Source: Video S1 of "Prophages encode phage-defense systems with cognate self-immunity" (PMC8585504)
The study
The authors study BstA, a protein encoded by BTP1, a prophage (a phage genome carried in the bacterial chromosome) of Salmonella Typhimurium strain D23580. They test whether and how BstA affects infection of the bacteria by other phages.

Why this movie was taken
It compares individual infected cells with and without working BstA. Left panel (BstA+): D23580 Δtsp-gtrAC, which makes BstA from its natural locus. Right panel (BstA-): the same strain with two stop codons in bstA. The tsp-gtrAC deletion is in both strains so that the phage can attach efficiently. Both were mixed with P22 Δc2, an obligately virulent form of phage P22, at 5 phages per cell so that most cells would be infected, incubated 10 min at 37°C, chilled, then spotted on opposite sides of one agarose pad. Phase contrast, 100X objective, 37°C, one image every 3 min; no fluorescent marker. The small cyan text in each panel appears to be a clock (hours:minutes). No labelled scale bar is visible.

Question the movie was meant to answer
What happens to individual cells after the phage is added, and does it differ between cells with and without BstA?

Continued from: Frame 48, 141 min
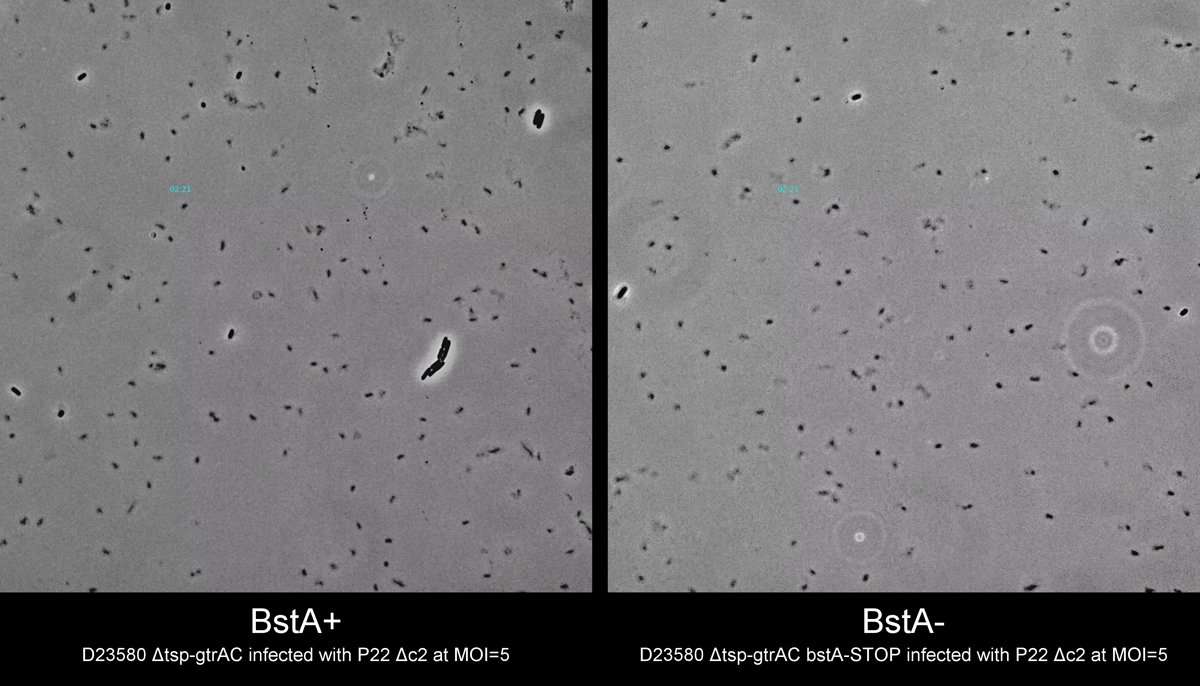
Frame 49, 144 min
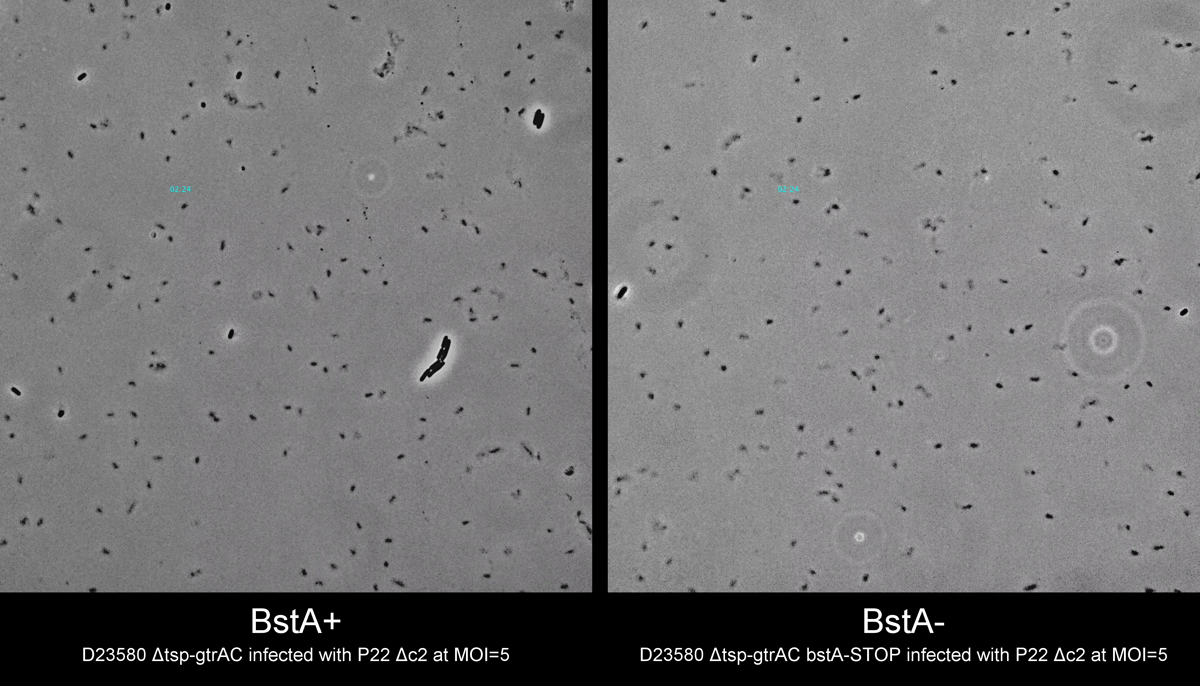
Late lysis takes one more BstA- cell: the dense rod in the upper part of the field collapses to a small remnant within this 3 min step, leaving two intact cells there. No BstA+ holdout clearly lyses, but one death among so few cells cannot separate the strains. A rod dying this late could have been caught by released phage or carried a slow first infection.

The larger BstA+ lineage stays dense, and the gaps between its rods remain clear, with at least four cells apparent, as expected after two rounds of division. The compact cluster in the upper right, the other proliferating BstA+ group, also stays dense. They contrast with about six small, dense BstA+ rods elsewhere, which remain intact but show no growth and may still be arrested. Of the two BstA- survivors, one is about twice its starting length but undivided and the other is a short rod.

So far, most cells have lysed with or without BstA. That argues against BstA rescuing most infected cells, and is compatible with abortive infection, in which they die releasing few virions. Showing that would require phage counts.

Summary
P22 Δc2 cannot lysogenize, so in a permissive cell it is known to replicate, assemble virions and burst its host. Phase contrast shows only host growth and loss of dense cytoplasm. From 0 to about 30 min both populations stay dense and lengthen slowly, by about 5% in 18 min, consistent with a latent period in infected cells. The first BstA- cells empty at 30-33 min and the first BstA+ cell at 33-36 min. The main wave runs from about 45 to 72 min in both strains; half of the cells have burst by about 57 min without BstA and 63 min with it. Each cell typically collapses within one 3 min step, often beside intact neighbours, which fits lysis timed by holin inside each cell. A minority keep growing, and stragglers, including several long rods, burst through 144 min. By then nearly all the original cells are ghosts. Two dense BstA- cells remain, against about six small BstA+ rods and two BstA+ groups that have grown and divided. One group divided at about 81-84 min and again by 114-117 min, reaching at least four cells. In the other, one rod divided at about 93-96 min, just before its neighbour burst. A third BstA+ rod divided at 42-54 min, but both daughters later lysed.

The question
Most cells lyse after phage addition whether or not BstA works, as the 0, 87 and 144 min frames show. The movie therefore answers clearly that BstA does not save most infected cells, and partly whether the strains differ. BstA- lysis runs about 6 min earlier, about twice as many BstA+ cells remain dense at 87 and 123 min, and clear divisions were found only with BstA. However, one field per strain and uneven infection could explain this. The movie cannot show whether dying BstA+ cells release fewer virions. Another movie of this study bears on that: when infected cells are mixed with a thousandfold excess of uninfected ones, the BstA+ field grows into a lawn while the BstA- field is cleared by spreading infection. Together they favour abortive infection, in which the infected cell dies but its neighbours are spared, although phage counts are still needed to measure virion yield.

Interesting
1. Two neighbouring BstA+ rods lengthen from the first half hour, one to about three times its starting length, then slow and burst by 138 min without ever dividing; a BstA- rod behaves alike and bursts at 99-102 min. They may have escaped at first and been infected later, which would mean some phage is released in the BstA+ field; a slow first infection is equally possible. P22 carries kil, whose lambda version blocks division (PMC3961180), so infection could explain growth without division. Confidence is high for the growth, low for its cause. Fluorescently labelled phage DNA could date infection.

2. Two BstA+ groups proliferate while a few small dense rods persist without growing, and one group survives the burst of a touching neighbour. The growing cells may be uninfected, resistant or protected from released phage, and the small rods dormant or stalled. I am confident of the contrast, not of its cause. Recovering the cells, testing phage sensitivity and adding uninfected controls would help.

3. Many lysed cells in both strains leave small, dark remnants, while others leave diffuse smears. Compact remnants may be collapsed envelopes or retained nucleoid, reflecting how completely endolysin cuts the wall. Confidence is low. DNA and membrane dyes, with lysis-gene mutants, could test this.

